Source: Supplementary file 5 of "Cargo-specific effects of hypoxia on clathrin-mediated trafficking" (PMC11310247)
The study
The authors use live-cell microscopy and vesicle tracking in a human breast cancer cell line, MDA-MB-231, to test whether low oxygen (1% O2) changes the number, mobility, directionality and lifetime of clathrin-coated vesicles, in unstimulated cells and in cells given fluorescent EGF or transferrin.

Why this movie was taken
It is the normal-oxygen (21% O2) example for EGF. The cell stably expresses GFP-tagged clathrin heavy chain (green), which marks clathrin at the plasma membrane and on vesicles from the membrane or the trans-Golgi network. Tetramethylrhodamine-labelled EGF (red) was bound on ice to stop uptake, the solution was replaced, and cells were warmed to 37 °C when imaging began. Panels appear to be green, red and merge, left to right; overlap is yellow. Widefield epifluorescence, one frame per second, 120 frames, clock 0 to 119 s; where this falls in the 80 min recording is not stated. Scale bar 10 µm.

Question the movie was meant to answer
How do the clathrin and EGF signals behave over two minutes in normal oxygen: how many spots carry both, and how do they move and persist?

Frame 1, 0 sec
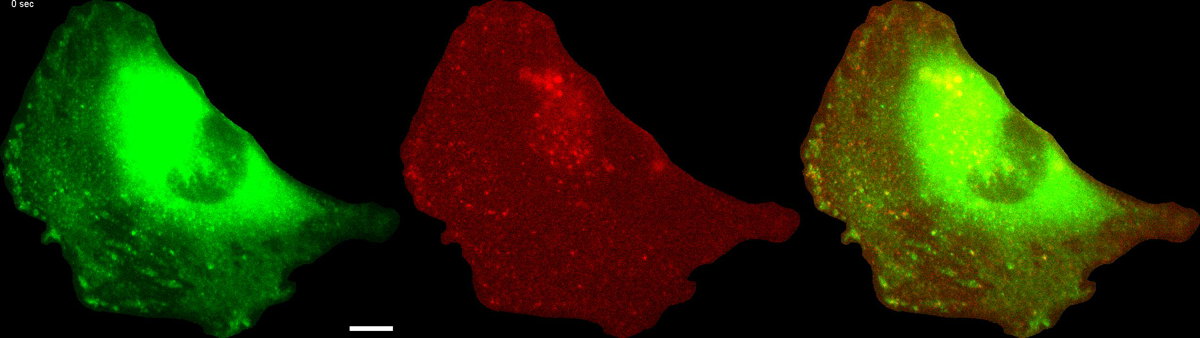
This breast cancer cell takes up EGF through its receptor. In the classical route, adaptors gather EGF-bound receptors into a pit, clathrin triskelia build a cage around it, dynamin cuts it free, and Hsc70 with auxilin strips the coat within seconds. The EGF then passes to early endosomes and moves along microtubules toward the cell centre for recycling or degradation. A spot carrying both labels could therefore be a loaded pit or vesicle, or an endosome with a clathrin patch. The movie tests how often the two coincide, and how such spots move and last at normal oxygen.

Uptake is already well under way: EGF sits in bright clusters beside the nucleus, as well as in scattered peripheral puncta. Since ice should have held it at the surface, this frame probably falls minutes after warming. GFP-clathrin forms many puncta across the spread cytoplasm, with coarser patches at the margin and elongated streaks in the lower lamella, possibly longer-lived flat lattices. Its intense pool beside the indented nucleus fits the trans-Golgi network and central endosomes plus cytosolic clathrin, but is saturated, so overlap there cannot establish shared vesicles. In the thin periphery, only some EGF puncta coincide with clathrin, as expected if many have already uncoated.

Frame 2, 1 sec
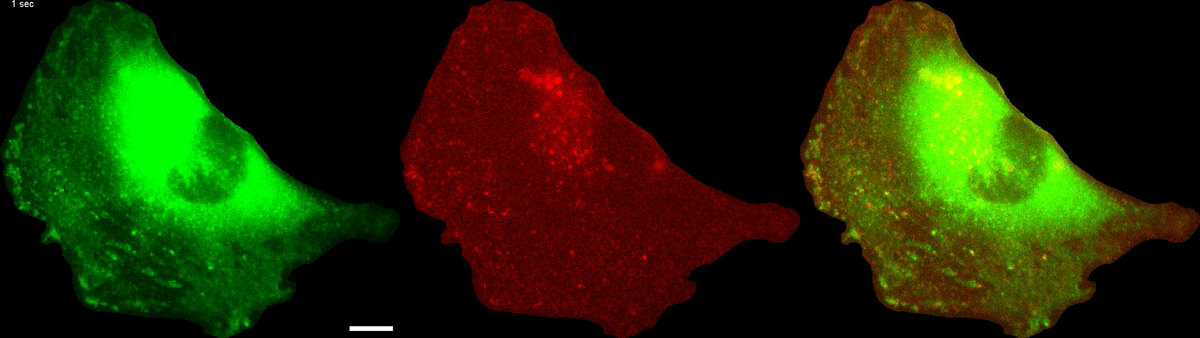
The cell's clathrin structures stay where they are over one second, which tells us that they are held in place but not how fast their coats turn over. The brighter clathrin puncta below the nucleus and the elongated streaks in the lamella shift far less than a micrometre. A vesicle or endosome on a microtubule motor can cover about a micrometre in that time, so these structures are probably held at the plasma membrane as pits or flat lattices, or are paused or tethered carriers. In HeLa cells, clathrin in such coats exchanges with a half-time of about 4 seconds (PMC6279376), so a motionless coat may still be swapping triskelia.

GFP-clathrin dims by two to three percent across the cell, most simply through early bleaching rather than loss of coats. The fainter clathrin spots vary in brightness, but no more than camera noise and slight focus changes would produce, so they are not evidence of coat assembly or uncoating. The EGF clusters beside the nucleus and the main peripheral EGF puncta also hold position, with no clear gain or loss of clathrin overlap.

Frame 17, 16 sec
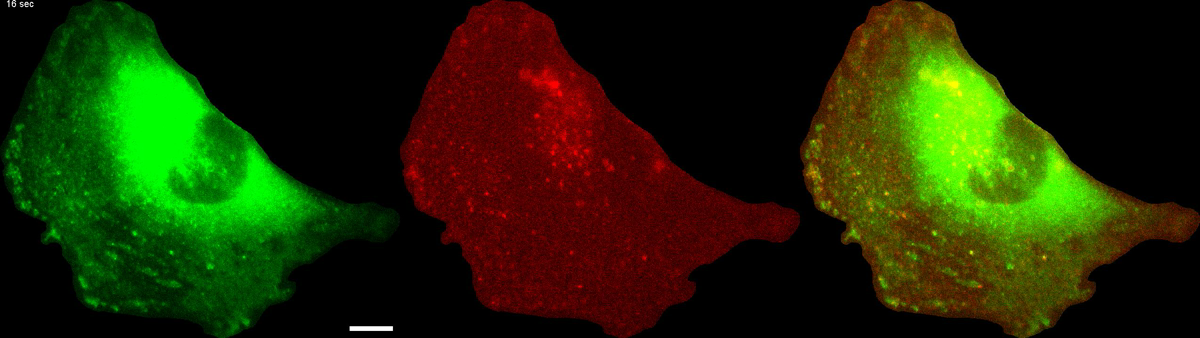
The cell brings some EGF endosomes together while its larger clathrin structures stay in place. On the far side of the clathrin pool from the lamella, two bright EGF bodies start about 2.6 µm apart and can no longer be told apart by 16 seconds, as expected of endosomes that dock or fuse, though overlap in depth would look the same. In the left periphery, one EGF spot lengthens and begins to separate into two, and a member of the short EGF row below it fades. Most other EGF spots keep their sites, with no inward run.

The streaks in the lower lamella and the coarse patches at the margin keep their positions and outlines, which favours adherent lattices or long-lived pits over carriers on motors. Finer clathrin puncta differ in pattern between moments, probably from short movements, coat turnover and focus drift, but individual ones cannot be followed securely.

Clathrin signal falls across the cell in the first five seconds, most simply by bleaching. After that the saturated pool hardly shrinks, while the cytoplasm around it brightens a little and the nuclear area dims.

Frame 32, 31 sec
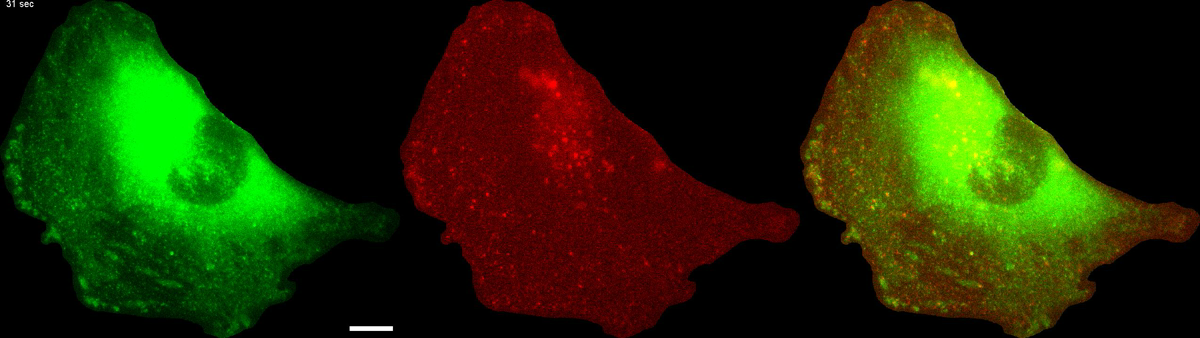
The cell keeps its main clathrin structures in place while one peripheral EGF body behaves as two. The spot that was lengthening in the left periphery becomes two EGF spots about 2 µm apart by 20 to 24 seconds, and by 31 seconds they are closing again. That would fit an endosome pulled into two parts, or two endosomes passing close to each other. Nearby, one EGF spot sits on a compact clathrin spot throughout, and neither moves, as expected of a tethered endosome with a clathrin patch or EGF held in a lattice.

At about 18 seconds the finer clathrin puncta sharpen abruptly along the cell edge and beside the pool while the lamellar streaks soften. That joint step is a focus change, so it is not evidence of new pits or lattice disassembly. The marginal patches and streaks keep their sites.

The saturated pool still shrinks, but the cytoplasm around it brightens while the whole-cell signal stays level. Bleaching alone does not explain that; clathrin spreading outward, the focus change or display scaling could. EGF endosomes beside the nucleus rearrange only locally.

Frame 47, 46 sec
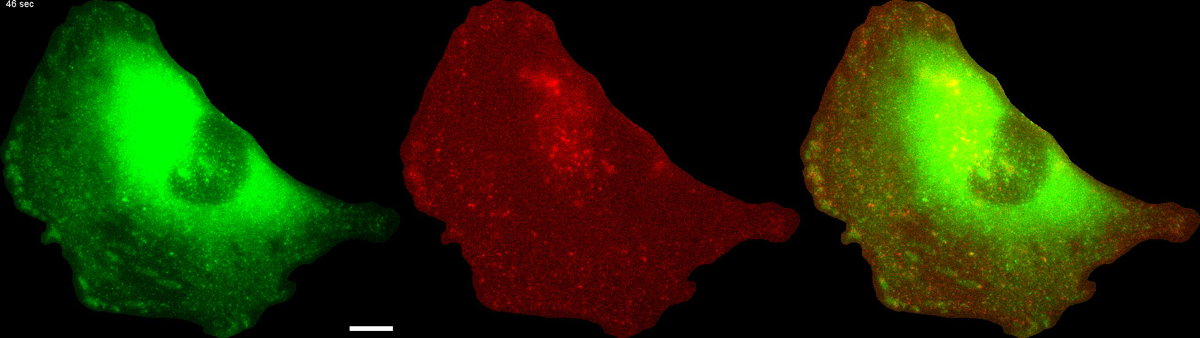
An EGF endosome in the left periphery starts to creep inward, covering a little under 1 µm from about 36 to 46 seconds. It carries little clathrin signal, so it is probably already uncoated. Nearby, the pair of EGF spots closes into one body by 38 seconds, consistent with rejoining or overlap of two endosomes. The EGF spot seated on a compact clathrin spot stays with it.

The lamellar streaks and marginal patches keep their sites for about 46 seconds. That is not yet exceptional, since canonical pits in other cells last about a minute on average (PMC2731173). At about 43 seconds the streaks, marginal patches and peripheral EGF all soften within a second or two, and fine puncta over the nucleus look crisp. Focus has probably risen from the adherent lamella, so the fading of peripheral EGF is not evidence of uptake or degradation. It also favours many of the nuclear-area puncta lying above the nucleus, on dorsal membrane or in cytoplasm there.

A brighter clathrin element now stands clear of the pool at the nuclear edge and keeps its place, while finer puncta around it change pattern. EGF endosomes beside the nucleus still only jostle.

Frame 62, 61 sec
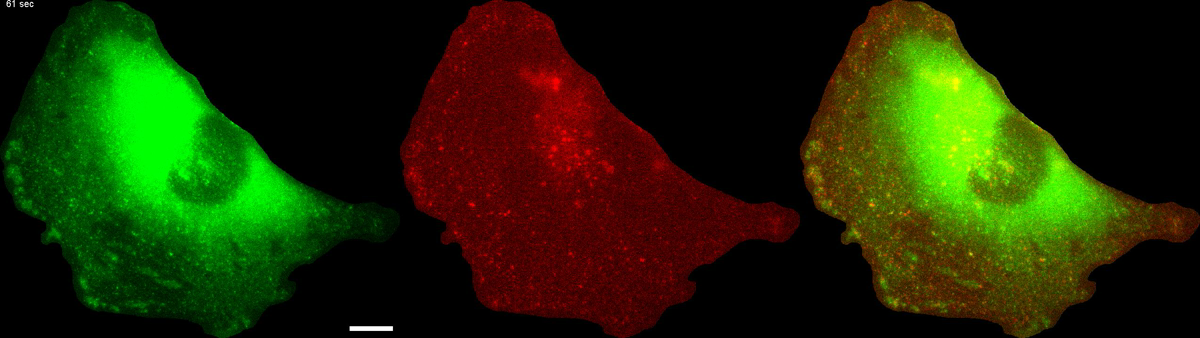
An EGF endosome at the edge of the central cluster leaves its site and moves outward. It had sat still for about 48 seconds, then shifts by roughly 2 µm away from the centre within about eight seconds. In the left periphery the other moving EGF endosome keeps creeping inward, by another 0.7 µm. Traffic in both directions suits endosomes that bind both dynein and kinesin; in HeLa cells they move toward and away from the centre (PMC3167862).

At about 53 seconds focus partly returns toward the lamella, and peripheral EGF sharpens with the streaks, so this is not new uptake. Three main streaks recover at their old sites and the marginal patches persist, now for about as long as an average pit. Some neighbouring streaks do not recover their earlier contrast, so those lattices may be disassembling, unless they lie at a different height.

About a fifth of the peripheral EGF puncta lie on a clathrin spot, roughly ten times more than chance would give, fitting a minority of EGF in coated pits, lattices or clathrin-bearing endosomes and a majority in uncoated endosomes. The bright clathrin element at the nuclear edge keeps its place.

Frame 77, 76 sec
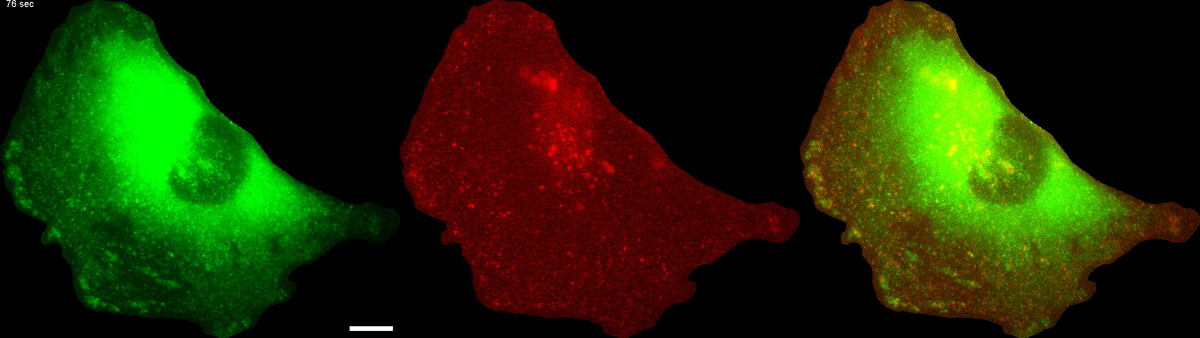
The cell now carries one EGF endosome clearly inward. The left-peripheral EGF spot moves almost 3 µm toward the centre between 61 and 76 seconds, most of it in the last few seconds and more than 1 µm of it in a single second. A pause, a slow creep and then a fast run is typical of an early endosome on microtubules; in HeLa cells dynein drives most long inward runs (PMC3167862). Clathrin signal under it stays near background, as expected after uncoating.

A second event separates the two labels. The EGF spot that had sat on a compact clathrin spot for a minute moves off it at about 65 to 70 seconds and comes to lie nearly 2 µm away, while the clathrin stays and sharpens. It could be EGF leaving a clathrin-coated structure, or an endosome that was only lying against it. Meanwhile the EGF endosome from the edge of the central cluster drifts another 1.3 µm outward.

On the far side of the pool, two bright EGF bodies that began 3.3 µm apart now lie 1.4 µm apart, close but not fused. Marginal patches and the three main streaks keep their sites.

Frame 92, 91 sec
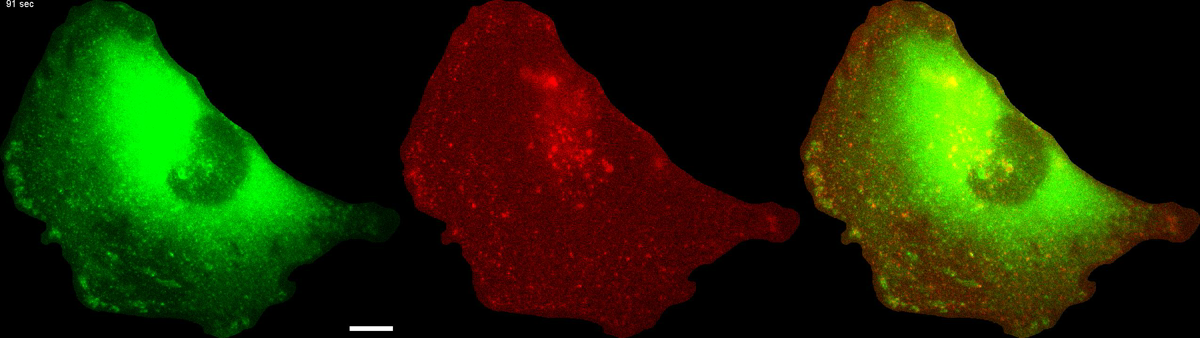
The cell moves EGF endosomes in both directions, with pauses and reversals. The left-peripheral endosome stops after its run and slips back about 0.7 µm, while the one that left the edge of the central cluster drifts about 1 µm farther outward. Opposing motors on one endosome would produce that, though none is labelled. Beside the nucleus the other EGF spots regroup only slightly, and the two bright EGF bodies beyond the pool stay close together.

The clathrin over the nucleus has two parts. The brighter element at the nuclear edge keeps its site and, from about 82 to 91 seconds, shows a dark centre that makes it curved or ring-like, whereas the finer group beside it changes pattern every few seconds. The first could be a Golgi or endosomal membrane bearing clathrin, and the second small coated carriers or dorsal pits. EGF spots overlap this region, which would fit clathrin on sorting endosomes, but widefield depth overlap could also produce it.

Marginal patches and three main lamellar streaks have kept their sites for about 91 seconds. Neighbouring streaks stay dim as these sharpen, so some lattices have probably lost clathrin, although height differences could contribute.

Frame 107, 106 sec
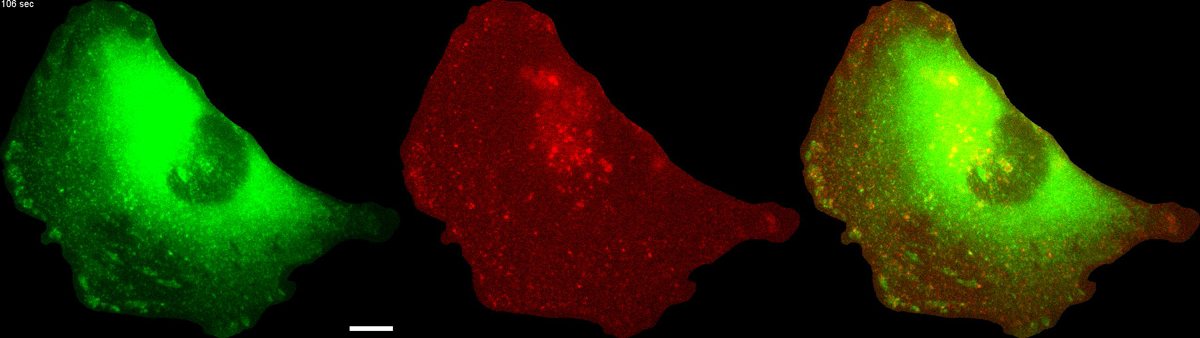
The EGF endosome that left the central cluster now makes a clear outward run, covering about 2.6 µm in the eight seconds after 91 seconds, then stopping. In all it has moved almost 6 µm farther from the centre. It looks stretched along its path, as expected of an endosome under tension from motors. Where it stops, clathrin puncta gather from about 97 seconds and coincide with it, which could be a clathrin patch on the endosome or coated structures nearby. The left-peripheral endosome resumes its way inward by about 1 µm.

The brighter clathrin element at the nuclear edge loses its open, ring-like look and is more elongated by 106 seconds. A Golgi or endosomal membrane that turns or changes shape could do this, as could a small focus change. Its finer neighbours spread into a looser arc, probably by short movements and coat exchange.

The three main lamellar streaks and the marginal patches hold their sites, while other streaks that were clear at the start are now faint. The bright EGF bodies beyond the pool still lie about 1.4 µm apart, with no further fusion or fission seen.

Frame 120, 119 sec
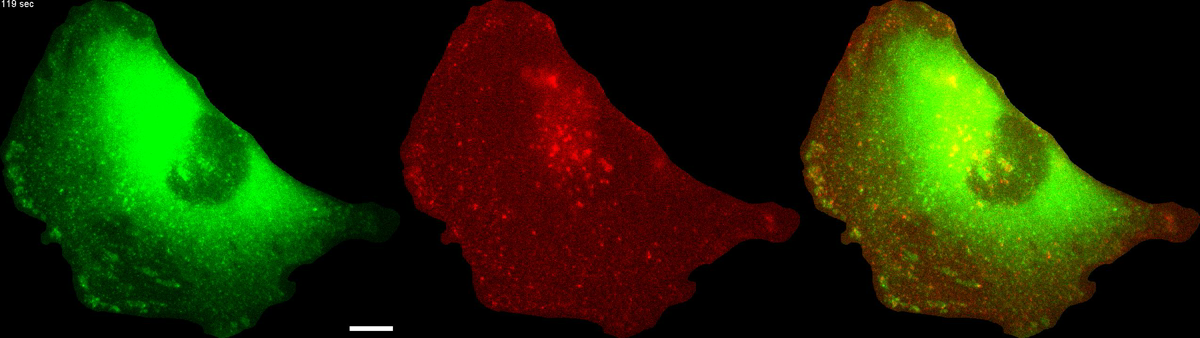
The EGF endosome that ran outward now reverses. It waits where it stopped until about 108 seconds, shifts by almost 2 µm toward the centre within about three seconds, then creeps on, ending roughly 3 µm nearer the centre but still outside the site it left a minute earlier. Neighbouring spots hold position, so stage drift cannot explain it. Two clathrin puncta under its stretched form stay behind as it leaves, so at least part of that clathrin was not on the moving endosome. Such a reversal fits an endosome switching between kinesin and dynein, though neither is labelled. The left-peripheral endosome moves about 1 µm farther in.

The narrow cell extension has drawn back: its clathrin-rich cytoplasm ends about 3 µm nearer the cell body than at the start, and the EGF at its tip has moved back with it and become more concentrated. Retracting membrane could gather EGF there, although better focus also helps.

Marginal patches and three lamellar streaks have kept their sites for two minutes, best explained by long-lived lattices or pit clusters; at least two other streaks have largely faded. Most EGF endosomes beside the nucleus only jostle.

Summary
The cell binds EGF at its surface, gathers bound receptors into clathrin-coated pits, sheds the coat after scission, and passes EGF to endosomes; that sequence is known from other work. Here, uptake is already under way at 0 s, with EGF endosomes clustered beside the nucleus and EGF puncta in the periphery. Most EGF endosomes jostle, but a few travel. One peripheral endosome moves about 6 µm inward from 36 to 119 s, with its fastest run near 75 s. Another leaves the edge of the central cluster at about 49 s, goes almost 6 µm outward by about 100 s, then reverses and returns about 3 µm. Stop-and-go movement both ways fits opposing microtubule motors. Clathrin marginal patches and three lamellar streaks keep their sites from 0 to 119 s, probably as lattices or pit clusters that renew in place, while other streaks fade. Finer puncta change within seconds, too ambiguously to separate movement, coat turnover and focus. The saturated clathrin pool shrinks while the cytoplasm around it brightens, so bleaching alone does not explain it; spreading, focus or display scaling remain possible. The narrow extension retracts about 3 µm.

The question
The movie answers it partly. Outside the saturated pool, a third to a half of the detectable peripheral EGF spots lie on a clathrin spot in the first 16 s and about a fifth from 46 s on, against 1 to 3% by chance. Abrupt focus changes at about 18 and 43 s mean that the fall need not be uncoating. Most peripheral EGF is therefore probably in uncoated endosomes. One spot carrying both labels persists for about a minute before its EGF moves off and the clathrin stays (65 to 70 s). The inward-moving endosome has little clathrin; the reversing one overlaps clathrin puncta where it stops (97 to 112 s) but leaves at least some behind. Coarse clathrin structures last at least 119 s, so the movie cuts off their lifetimes. One normal-oxygen cell says nothing about the effect of hypoxia.

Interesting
1. Three lamellar clathrin streaks outlast the roughly one-minute average pit of other cells (PMC2731173), while at least two others largely fade over the two minutes. They could be flat lattices at different stages; in another cancer line EGF enlarges such lattices through EGFR and integrin β5 (PMC8850434). I am confident of the three streaks' persistence, less of the others' loss because focus shifts. TIRF with integrin β5 and AP-2 labels, plus FRAP, would test identity and exchange.

2. An EGF endosome goes outward, stops among clathrin puncta and reverses (49 to 119 s). It could be a tug-of-war between motors, or tethering to a clathrin-bearing membrane before release. I am confident of the path, not of the cause. Fast confocal stacks with microtubule, EEA1 and Hrs labels, with dynein inhibited, would separate these.

3. EGF at the tip of the narrow extension becomes distinct from about 46 s and concentrates through 119 s as the tip draws back. Retraction could gather EGF-bearing membrane, or endosomes could be delivered there; focus also improves early on. I favour retraction plus focus, with moderate confidence. Volumetric imaging with a membrane marker would decide.

